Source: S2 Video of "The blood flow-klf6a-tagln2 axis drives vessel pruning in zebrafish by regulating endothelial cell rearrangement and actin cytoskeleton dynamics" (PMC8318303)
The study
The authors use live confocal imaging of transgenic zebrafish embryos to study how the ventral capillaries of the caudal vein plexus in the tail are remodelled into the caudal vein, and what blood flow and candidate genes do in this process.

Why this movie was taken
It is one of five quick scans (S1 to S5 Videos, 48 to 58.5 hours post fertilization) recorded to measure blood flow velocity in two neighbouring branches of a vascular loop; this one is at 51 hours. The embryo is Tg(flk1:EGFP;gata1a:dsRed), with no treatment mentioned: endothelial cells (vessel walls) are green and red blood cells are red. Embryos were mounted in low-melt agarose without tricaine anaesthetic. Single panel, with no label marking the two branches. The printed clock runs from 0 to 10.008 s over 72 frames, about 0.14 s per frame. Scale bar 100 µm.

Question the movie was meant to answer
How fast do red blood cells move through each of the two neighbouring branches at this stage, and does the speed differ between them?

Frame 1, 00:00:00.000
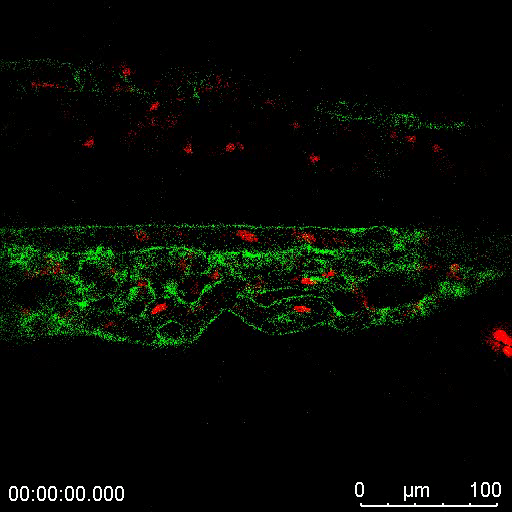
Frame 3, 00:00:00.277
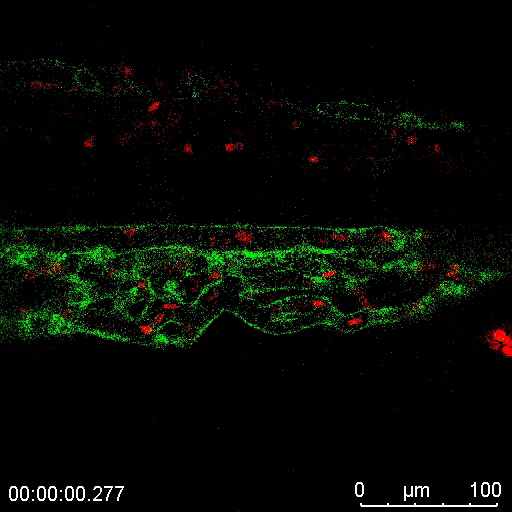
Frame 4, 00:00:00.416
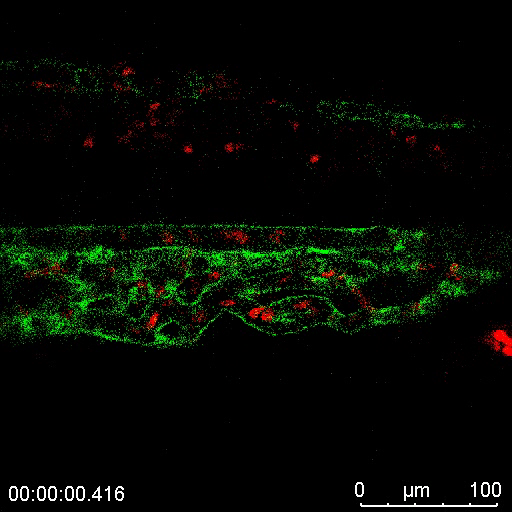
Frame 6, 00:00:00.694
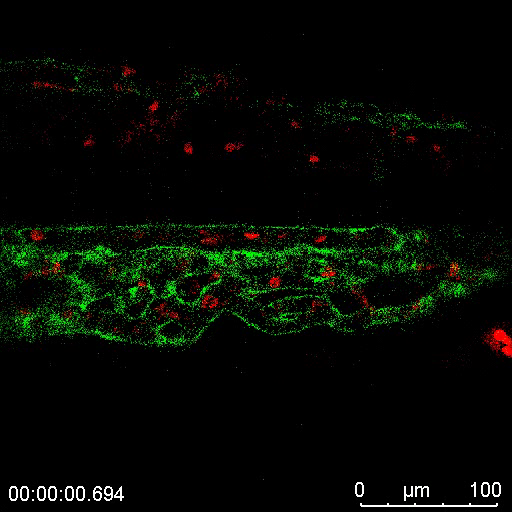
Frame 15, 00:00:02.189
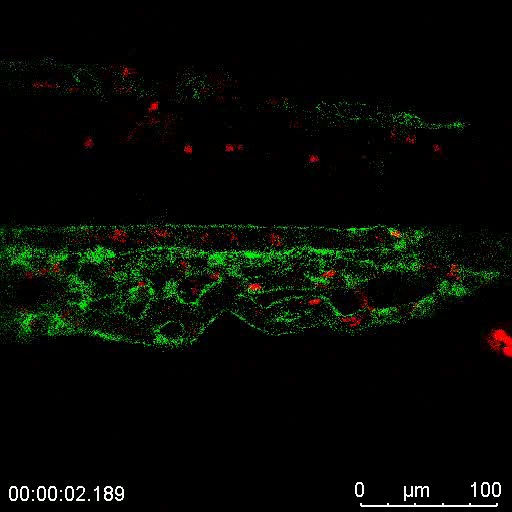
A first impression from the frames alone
Two similarly wide arms of one small loop receive very unequal numbers of red cells. By the counts in my notes, gata1a:dsRed cells lie beside the island in the dorsal arm in about 30 to 35 of 72 scans but in the ventral arm in only 6 to 8, and no clear cell is seen there in the first 3 s or the last 1.5 s. The arms look similarly wide, so lumen width in this plane does not explain the skew. Plasma skimming at a fork is known to starve the slower branch of red cells, so a modest flow difference could be amplified. Guess: the ventral arm is perfused mainly by plasma and is becoming the losing branch before its wall changes. A ventral arm partly out of focus is the main alternative.

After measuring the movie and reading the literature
The losing vessel arm carries few red cells
In one small vein loop in one zebrafish tail, the lower arm held 9 of 52 red-cell sightings in ten seconds (8 of 40 to 14 of 61 by threshold), and the paper's own figure shows it is the narrower, slower arm that later closes.

The cause cannot be tested here: there is no z-stack, plasma tracer or second embryo, and my attempt to measure speed failed. What follows concerns one loop in one fish.

The skew is real in this plane. At 51 hpf the ventral arm beside the island held 9 of 52 red-cell sightings (8 of 40 to 14 of 61 by threshold). Sightings are cell-frames, so cells can count twice. Narrow gates give ventral 1 of 14, 5 of 17 and 6 of 28; the middle one is not significant by itself. Red per pixel is 0.45 of the dorsal value (0.30-0.68). The outer walls are equally sharp and the lumens equally dark in green, which argues against gross defocus, but the lower wall is dimmer, so a depth difference may contribute.

The arms are not quite similar in width: 10.8 and 8.5 µm in plane, about 13 and 9 µm in the paper. The reader's empty periods hold only at strict thresholds; faint ventral cells appear early and at the end.

Later movies of apparently the same loop go further: 1 of 159 sightings is ventral from 53.5 to 58.5 hpf. At 48 hpf the ventral arm holds 28 of 46, but the gates disagree and the plane cuts the dorsal wall, so I do not claim a reversal.

The paper already follows this loop. Fig 2C shows the lower branch losing red streaks, 2D its narrowing, 2E its slowing to zero by 56 hpf, with closure at 73.5 hpf. The guess that it is the losing branch is right. The guess that this precedes wall change is not supported: it is already narrower, and the authors say stenosis precedes no perfusion.

Plasma skimming is possible but hardly required at 51 hpf. From the paper's widths and speeds the lower arm should carry about 0.23 of bulk flow; its red cell flux share is 0.13-0.19, using figure read-offs and round lumens. At 53.5 hpf the gap is larger (0.04 versus 0.17), but the stack in Fig 2C shows lower-branch red cells then, so the movie plane probably undercounts.

Per-arm red cell counts are not plotted in the paper, but the general result is known: PMC8220266 reports red cell depletion before stenosis and regression in the same plexus and names plasma skimming. What is left is a count for one loop. Whether plasma still flows after red cells stop is open and would need a tracer with volumetric imaging at 51-56 hpf.

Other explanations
1. The focal plane misses cells in the ventral arm. For: Fig 2C stacks show lower-branch streaks at 51 and clearly at 53.5 hpf, where the single plane shows 0-1 ventral cells; stack and quick scan need not be simultaneous; the lower wall is dimmer. Against at 51 hpf: equal wall width and equal luminal green. Sole cause 10%; contributor 40%.
2. Strong plasma skimming (ventral arm mainly plasma). For: red per pixel ratio 0.45; at 53.5 hpf red flux share 0.04 versus expected bulk share 0.17. Against: small flux gap at 51 hpf, no tracer, and Fig 2C red cells at both ages. Dominant cause 15%.
3. Chance in a 10 s clip. Against: 9 of 52, stable thirds, bootstrap excludes 1, later movies agree; one of three gates at 51 hpf is not significant alone. About 2%.
4. True reversal of red cell share between 48 and 51 hpf. For: 28 of 46 ventral at 48 hpf. Against: the three gates at 48 hpf disagree (ventral 9 of 10, 9 of 19, 14 of 19; only the first has p below 0.05), and that first gate lies where the plane cuts the dorsal wall (lumen green 55 vs 31; blurred upper wall 2.92 µm). 15%.

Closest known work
Nearest: PMC8220266 (passages opened). Simulations of mouse retina plus live imaging of the zebrafish caudal vein plexus: intermittent or complete red cell depletion is followed by stenosis and regression; depletion is attributed to plasma skimming and is not predicted by diameter. Same: tissue, phenomenon and the first reader's mechanism. Left as new: only per-arm counts for one loop at five ages.
PMC8318303 (source, opened): same loop, diameters and speeds, no flux counts.
PMC10706262 (passages opened): pillars and meshes in the caudal vein plexus, a comparable line; relevant to the island; no per-arm counts in the passages read.
Not opened, listings only: PMC5054008 and PMC6026200 (red cell modelling and pillars in this plexus), PMC10721208 (zebrafish microvessel flow model), PMC4401640 (vessel regression by endothelial migration).

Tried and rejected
Kymograph cross-correlation for speed and direction: failed. Defocus as sole cause at 51 hpf: not supported by wall width and luminal green, but wall brightness differs. Chance: rejected overall, though one narrow gate gives p = 0.14. A 48-to-51 hpf reversal: not accepted, gates disagree and the plane grazes the dorsal arm. Stationary red material counted as flow: removed by median subtraction; median red in the loop is low at 51 hpf (12.5 against 216 in a known stationary cell).

